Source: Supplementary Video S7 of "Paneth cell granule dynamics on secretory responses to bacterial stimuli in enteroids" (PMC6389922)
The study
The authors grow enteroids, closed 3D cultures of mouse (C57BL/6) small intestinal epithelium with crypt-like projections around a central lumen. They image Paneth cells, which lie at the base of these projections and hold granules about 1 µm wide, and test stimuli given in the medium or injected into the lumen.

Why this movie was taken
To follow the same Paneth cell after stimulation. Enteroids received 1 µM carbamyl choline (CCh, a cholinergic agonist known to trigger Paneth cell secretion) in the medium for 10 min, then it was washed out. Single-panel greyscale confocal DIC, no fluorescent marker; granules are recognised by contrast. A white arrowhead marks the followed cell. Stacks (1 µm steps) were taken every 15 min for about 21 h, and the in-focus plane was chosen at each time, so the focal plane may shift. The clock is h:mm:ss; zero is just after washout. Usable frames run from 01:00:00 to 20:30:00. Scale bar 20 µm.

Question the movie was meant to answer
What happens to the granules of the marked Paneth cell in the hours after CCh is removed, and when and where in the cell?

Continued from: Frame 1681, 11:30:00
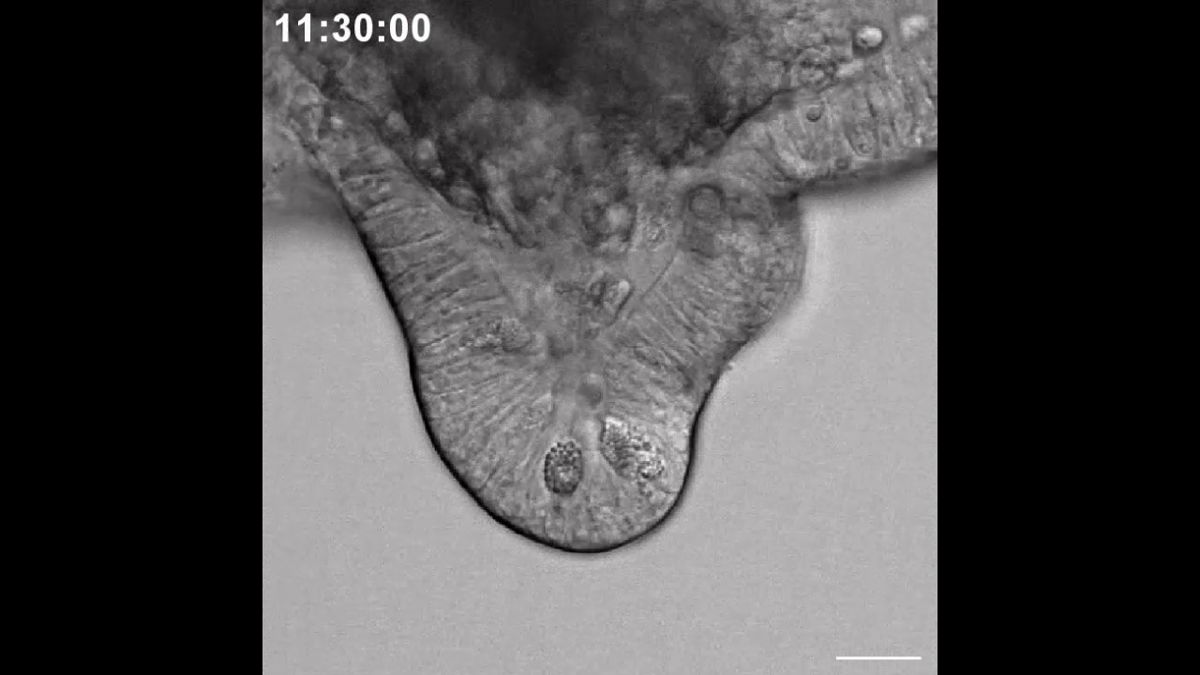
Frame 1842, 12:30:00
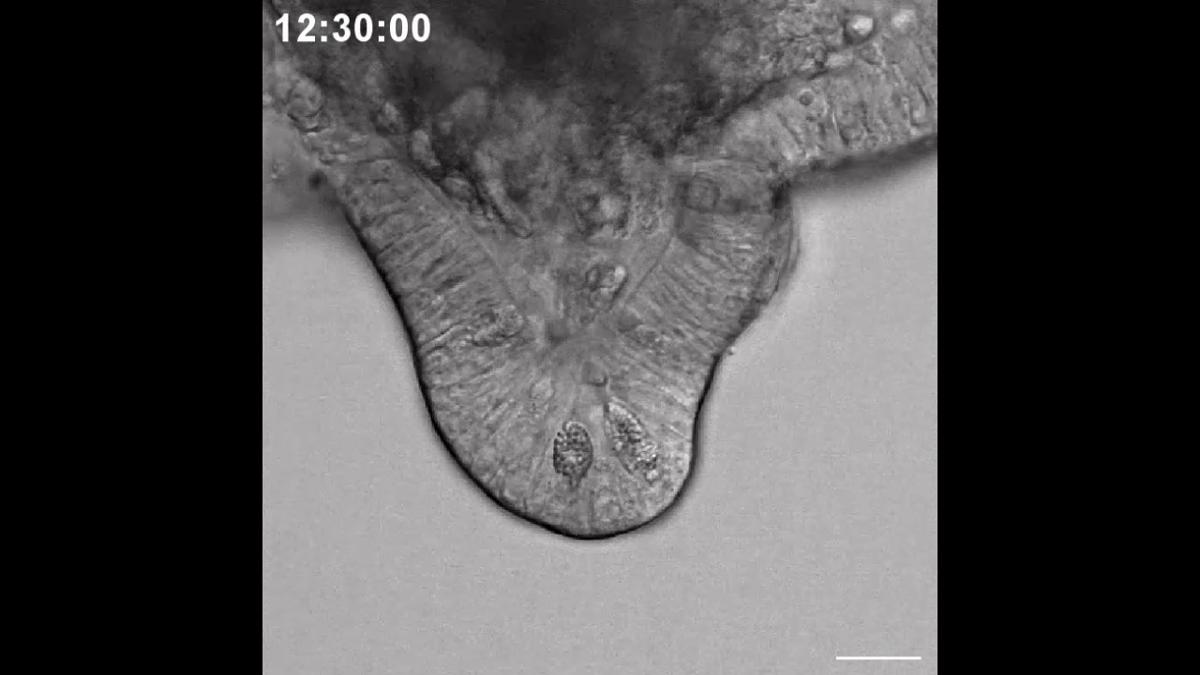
The marked Paneth cell keeps its enlarged store and packs it more tightly, so refilling seems to hold for this hour without clearly advancing. The basal granules, wide and loose at 11:30, draw into a compact band at 11:45, loosen at 12:00, then form a narrower continuous column by 12:15. At 12:30 that column is still 20 µm long or slightly more and tapers to a thin neck at the lumen. Granules being drawn apically could produce this, but the 12:00 loosening shows that movement or focus still reshapes the store. The drop in width means that part of the gain at 11:30 was probably spreading rather than new cargo.

No discharge is evident: the round body in the lumen beside this apex has been there since 07:15. From 12:15 a thin line, probably the edge of the narrowing lumen, runs from it to the marked apex. The base neighbour stays a dense oval and regains a short basal tail only at 12:30, while the higher cell's granules alternate between an apical cluster and a looser band. The bud tip and the lumen contents shift together by about 2 to 3 µm, which argues against true tip retraction.

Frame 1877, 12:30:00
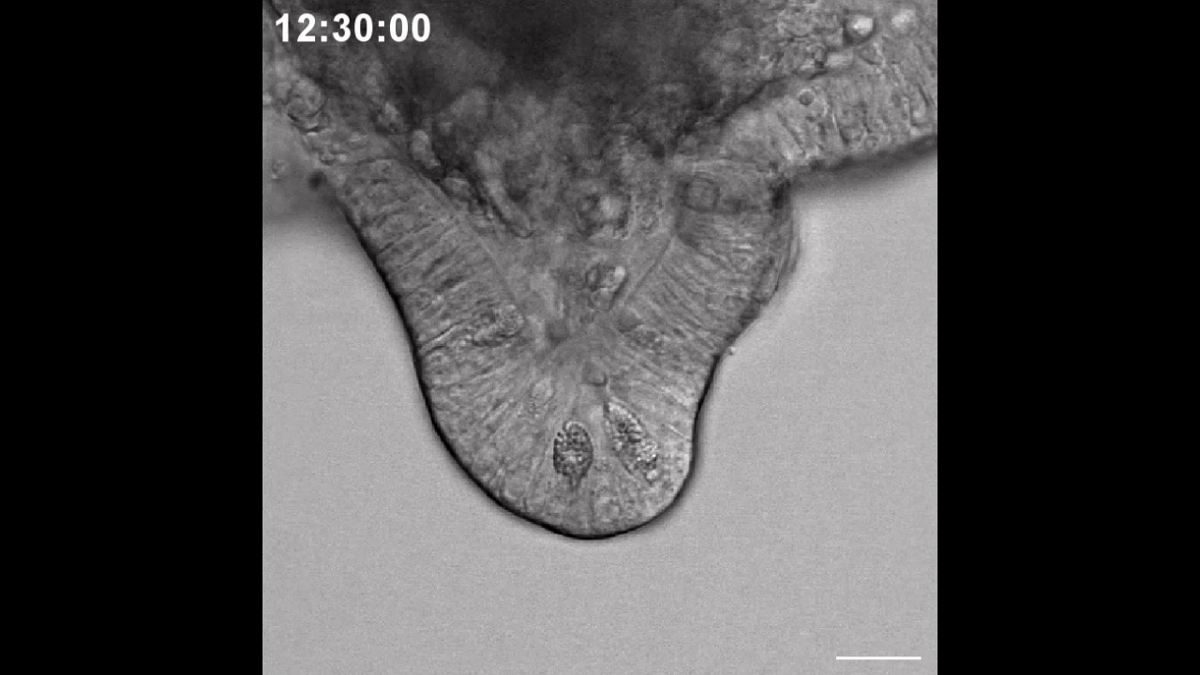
The marked Paneth cell shows no new behaviour, because the movie is holding on a single time point: the clock stays at 12:30:00, and the cell's tapered granule column, its neighbours and the bud outline are unchanged. The stillness says nothing about whether secretion or refilling has paused.

The held view does show where the store stands. Granules run without a gap from the thin neck at the lumen to a coarse group at the basal end, so the cell has no granule-free zone between its apical pool and the basal granules. That arrangement would suit new cargo, probably from the Golgi, feeding the existing pool, but a single time point cannot show direction. If the cell is still refilling, later frames should show the column staying at least this long while its apical part widens. A return to about 17 µm without apical widening would instead favour redistribution, a focus change or some granule loss.

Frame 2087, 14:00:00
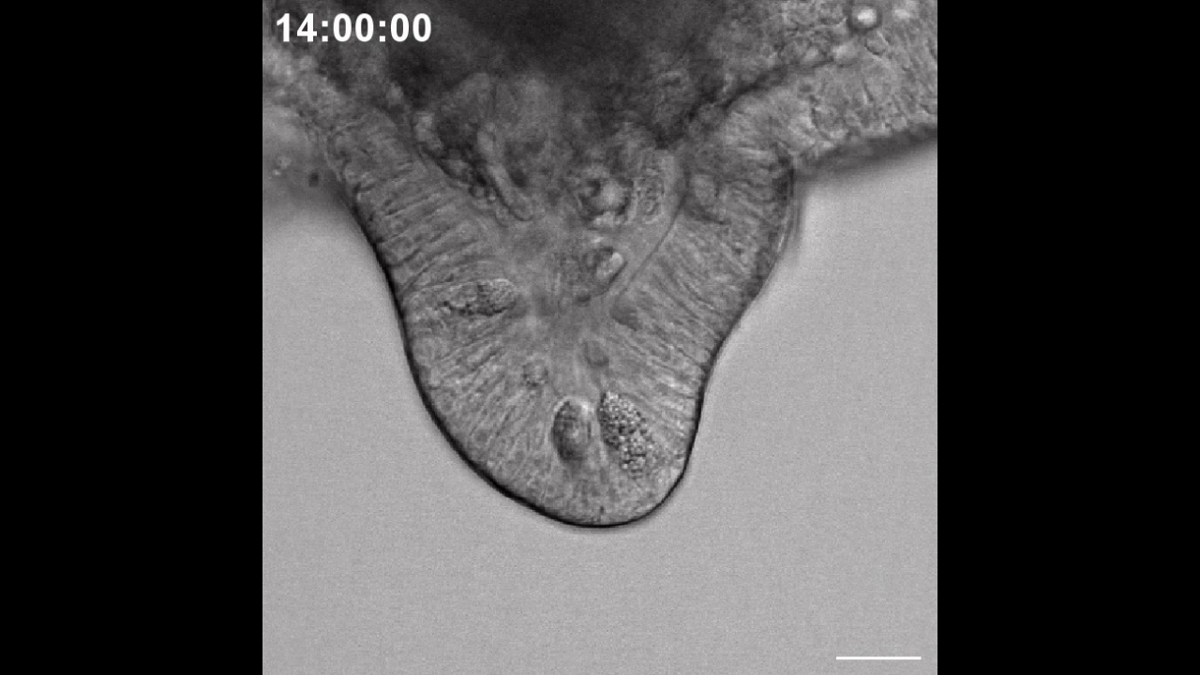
The marked Paneth cell now meets the prediction for refilling: its apical cytoplasm fills while the basal granules remain. Its store is bent and broadest basally at 12:45 to 13:00, straightens by 13:15, and by 14:00 is about 23 µm long, with closely packed granules where the thin neck used to be. New cargo from the Golgi joining the apical pool would produce this. However, most of the widening comes in the last 15 minutes, as the base neighbour's granules blur into a smooth oval. A plane shift may therefore be showing a wider section of the marked cell, so the amount gained is uncertain. A refractile fleck about 2 µm across marks the luminal tip of the store from 12:45 to 13:15; a few granules at the apical membrane or a little released material could do this, so minor secretion is not excluded, but no large discharge occurs.

The earlier bending probably comes from next door: a clear rounded cell, about 10 µm across, indents the store at 13:00 and is gone by 13:15. It could be mitotic, but no daughters are resolved. This means that neighbours can reshape the store without changing its contents. The higher cell's band also lengthens basally by 13:45.

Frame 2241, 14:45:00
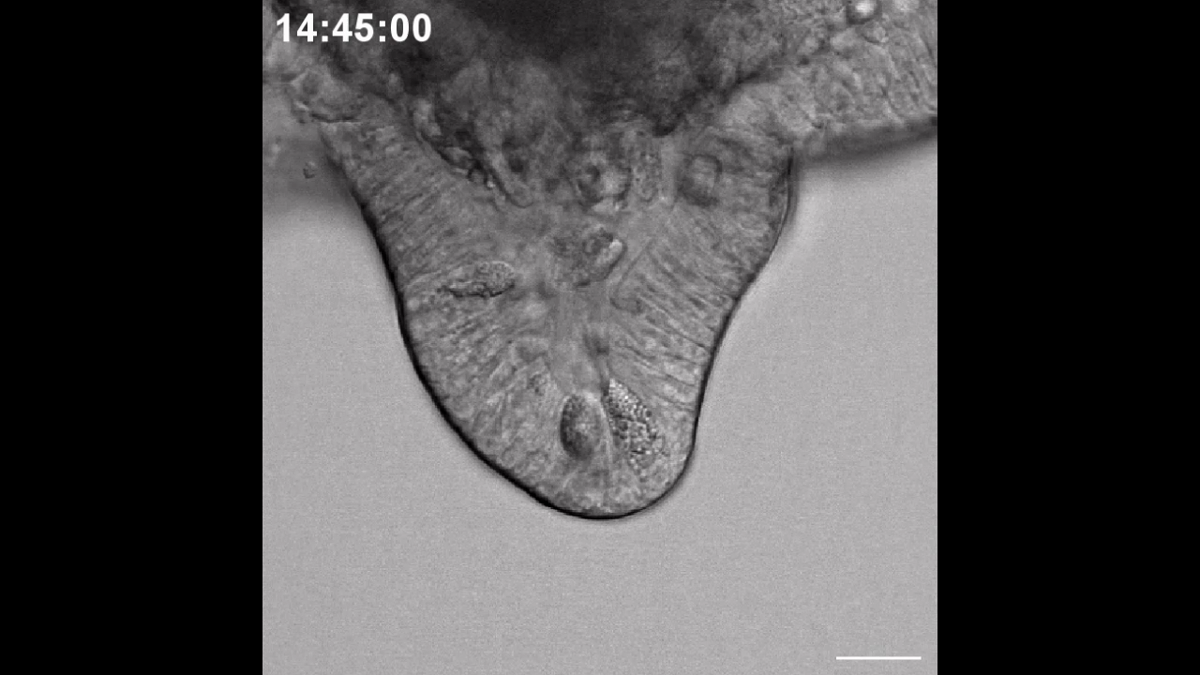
The marked Paneth cell keeps its enlarged store for another 45 minutes, so the filling seen at 14:00 looks retained rather than momentary. Granules still reach from the luminal tip almost to the basal edge, about 23 to 25 µm. The store sorts briefly at 14:30 into a tightly packed apical group and a rounder basal one, then is continuous again by 14:45, with fine, close-packed granules apically and coarser, looser ones basally. This would suit new cargo still joining from the Golgi side, but no granule can be tracked. The very tip narrows again, so part of the apical widening I reported at 14:00 was probably focus.

No discharge is evident: the body in the lumen beside this apex is unchanged. The base neighbour remains a smooth oval with no lasting basal tail, while the higher cell's granules draw into a more compact apical group by 14:45. The bud tip, lumen contents and granule stores all shift together by 2 to 4 µm, so this is probably displacement of the bud, not retraction.

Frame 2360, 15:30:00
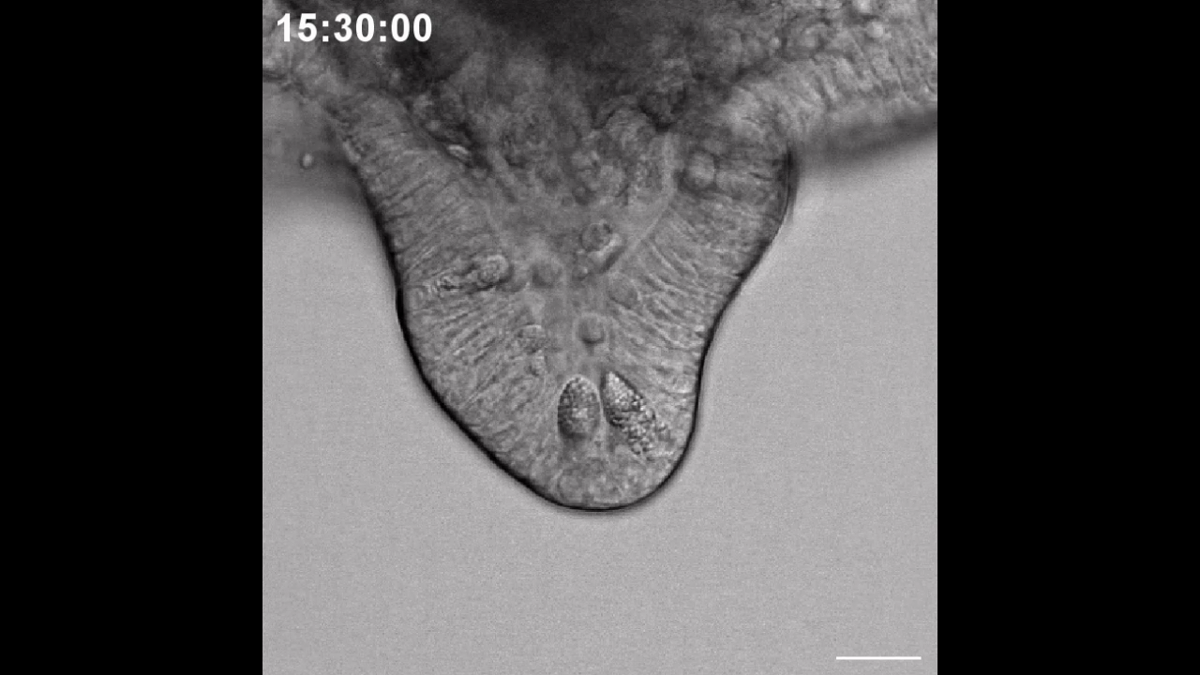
The marked Paneth cell keeps a large store, about 23 µm long, and arranges it more clearly by position. By 15:00 fine granules fill a broad apical wedge up to the lumen. By 15:15 a notch sets this wedge off from a narrower, coarser basal group, which is still connected and slightly splayed at 15:30. Stored granules packing apically while newer cargo enters basally would fit, but the apical widening coincides with sharper focus, so further refilling is not shown. The store is no longer growing clearly, and no discharge is evident.

The base neighbour resolves into a tightly packed oval of individual granules without changing size. Its earlier smooth look was therefore focus, not altered granules. The higher cell divides its granules into a rounded apical cluster and a loose basal trail by 15:30, so two-pool arrangements recur without synchrony.

In the wall between these neighbours, where faint grains have been visible since about 12:00, a rounded cap near the lumen is now distinct from a small granular group below it. The persistence suggests another secretory cell lying partly in the plane; new differentiation cannot be inferred.

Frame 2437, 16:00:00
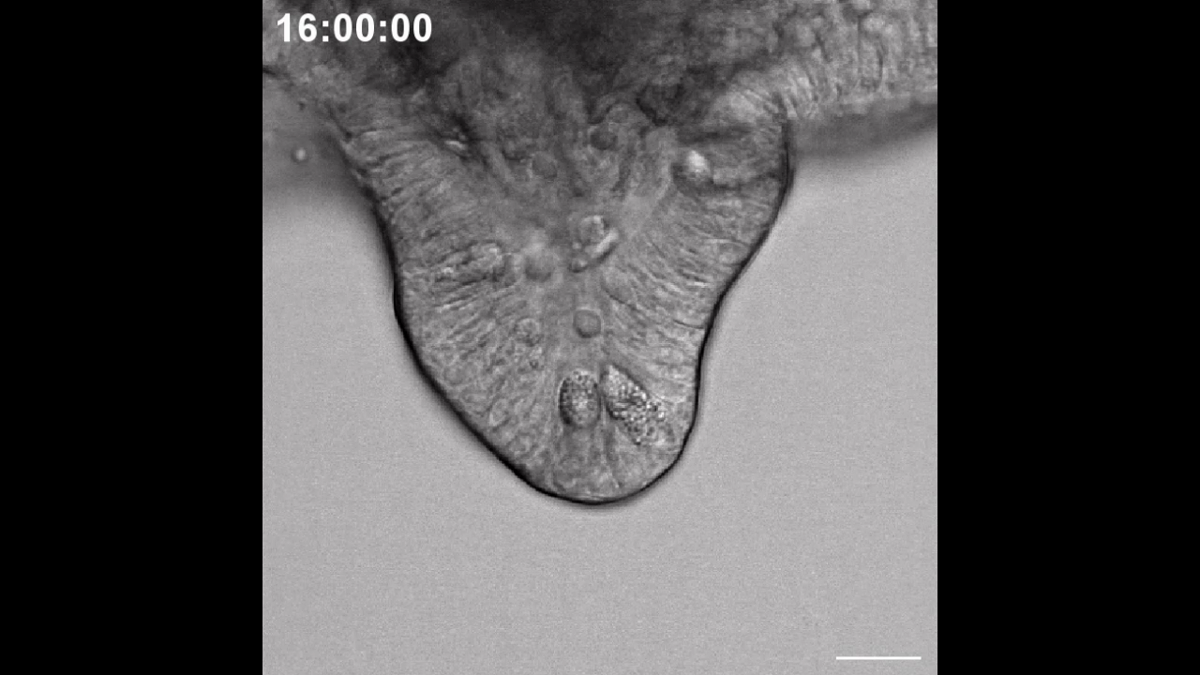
The marked Paneth cell holds its large store but redistributes it basally. The notch separating the apical wedge from the basal group closes by 15:45. By 16:00 coarse granules spread across a broad basal half, while finer ones narrow toward the lumen. The store is slightly shorter, about 22 µm, and its in-plane area is not larger than at 15:30, so looser or sideways packing of the same granules fits the extra basal width better than new cargo from the Golgi. The two-zone pattern at 15:30 was therefore a passing arrangement rather than a settled step in maturation. Nothing suggests discharge, as the luminal body near this apex is unchanged.

The base neighbour stays a compact oval with no basal granule tail. The higher cell's apical cluster and trail merge into a faint, loose band, partly because the plane shifts by 16:00. The small granular groups between these neighbours are still present, which supports another secretory cell there.

Thin cell borders reach the basal edge between the two basal Paneth cells. They may belong to a slender intervening cell, the position stem cells occupy in crypts generally, but no marker identifies it.

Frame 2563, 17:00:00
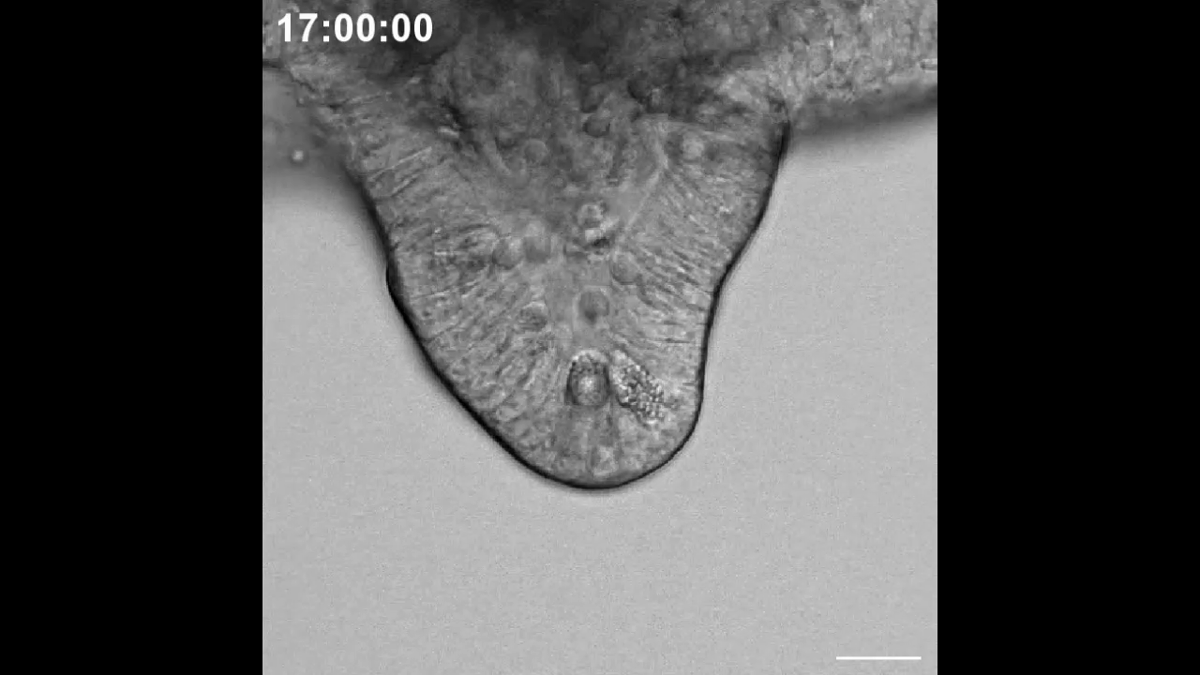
The marked Paneth cell keeps its store but packs it into a shorter column, so the basal spread at 16:00 does not continue as net filling. Coarse granules still loop toward the basal edge at 16:15, then close up at 16:30 to 16:45. By 17:00 the store is about 20 µm long, down from about 22 µm, with tightly packed granules tapering basally. Retention of the same granules by closer packing fits best; a small loss is possible, but no new material appears in the lumen. The 16:00 widening was therefore probably loose packing rather than new cargo.

The base neighbour changes more: from 16:30 its distinct granules become an apical cap over a smoother, rounded core. Local granule loss or a vacuole could do this, but so could a different plane through its store.

The granular group between the neighbours keeps its rounded apical cap, further supporting another secretory cell. A rounded cell opposite, clear at 16:15, loses its outline by 16:30, with no daughters resolved. Tip, stores and luminal body shift together by about 4 µm, again suggesting displacement.

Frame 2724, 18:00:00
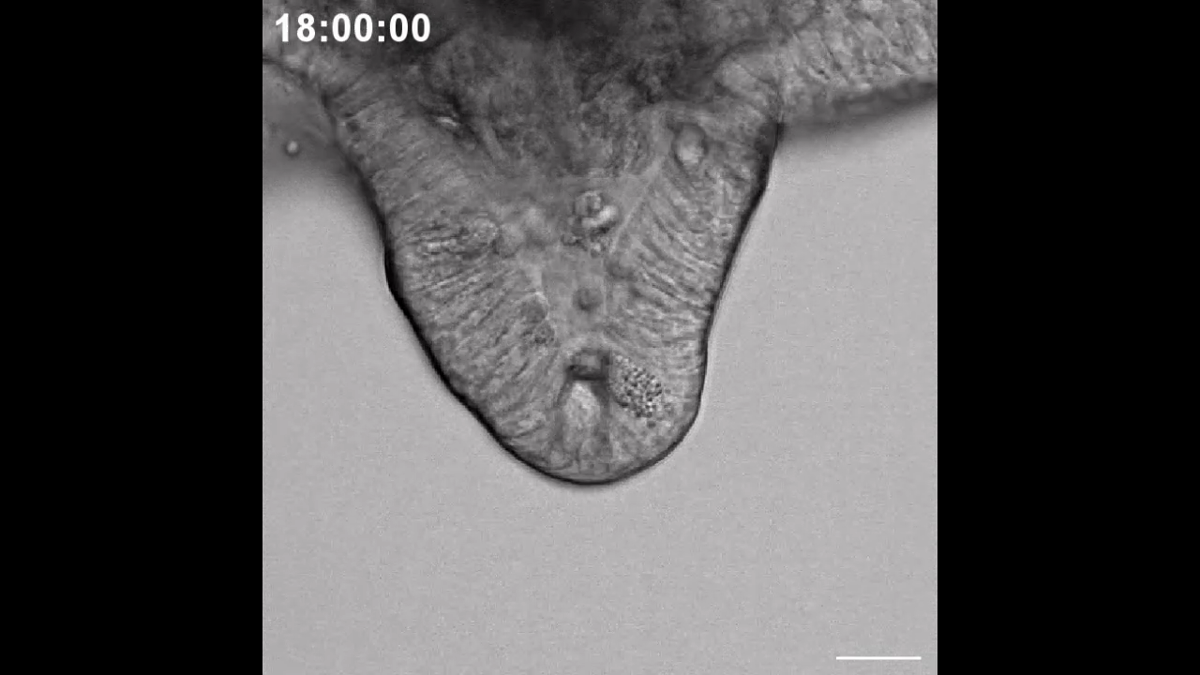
The marked Paneth cell keeps a well-filled store and packs it more compactly, so it seems to be holding granules rather than adding to them. The store broadens against the lumen by 17:15 and stays a wedge tapering basally through 17:45, with loose granules at its basal end. By 18:00 it is a rounder oval, about 18 to 19 µm long, with only a few granules outside it. Closer packing, slight loss or a changed plane could shorten it, but no new luminal material suggests discharge.

The base neighbour diverges sharply. A narrow granular oval at 17:15 becomes a dark apical dome by 17:30, and by 18:00 only a dark apical band sits above a large, smooth, clear region with no resolved granules. The return of granular texture at 17:15 weakens the local loss I suggested at 17:00. A vacuole, real depletion or injury could now be emerging, but an off-centre plane remains possible. The cell still spans the wall, so extrusion is not seen.

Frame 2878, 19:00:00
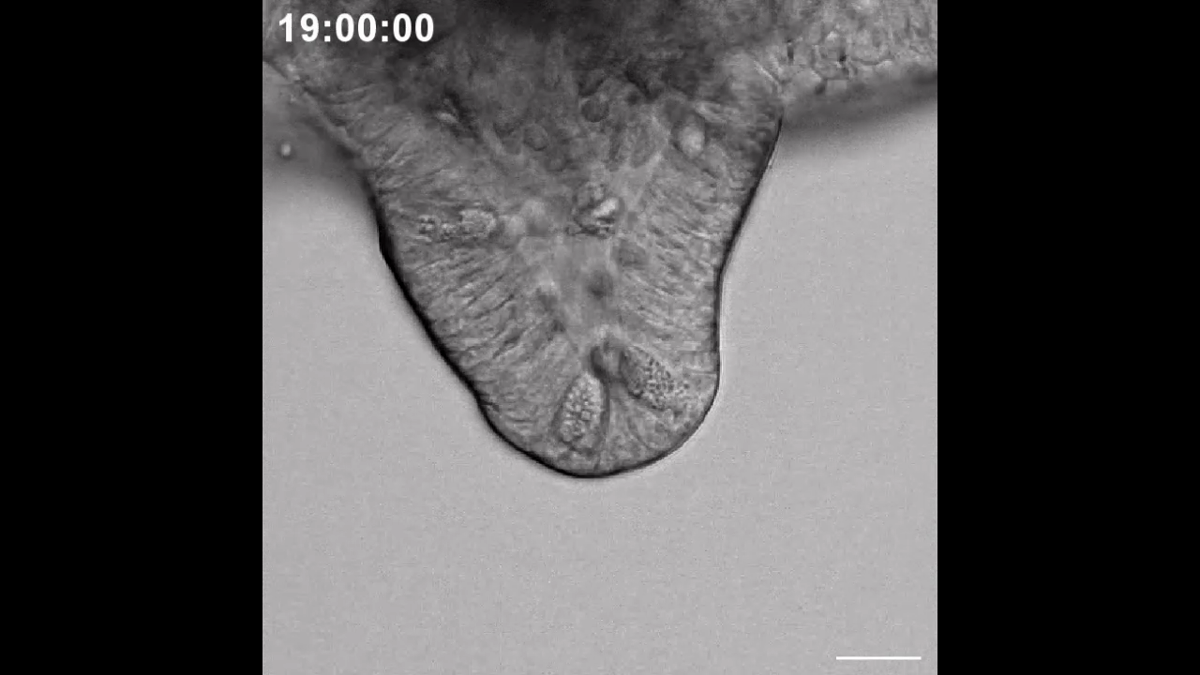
The marked Paneth cell still holds a full store 19 hours after washout and extends it basally again. Its compact oval lengthens from 18:30, and by 19:00 fine, close-packed apical granules lead into looser ones near the basal edge, about 20 µm in all. The shortening at 18:00 was therefore probably packing or focus, not lasting loss. New cargo from the Golgi could supply the basal granules, but so could spreading of older ones.

The region below the base neighbour's former apex, still clear at 18:45, shows a full oval of coarse granules at 19:00. Fifteen minutes is too short to rebuild a store through the ER and Golgi, so the clear region at 18:00 was most likely a store out of focus rather than a vacuole or a depleted cell. Whether it is the base neighbour's own store is uncertain: the oval sits several micrometres closer to the basal edge than that store did, while the dark structure stays near the old position with a stalk running basally. The base neighbour may have tilted, or a second Paneth cell may have entered the plane.

The dark structure lies between the two stores' apices, where slender cell borders converge, so it may be an intervening cell, the base neighbour seen off-centre, or the lumen's end. The higher cell again separates its granules into apical and basal groups. A rounded cell appears near the lumen on the marked cell's flank by 18:30 and fades by 19:00; it may be mitotic, but no daughters are resolved.

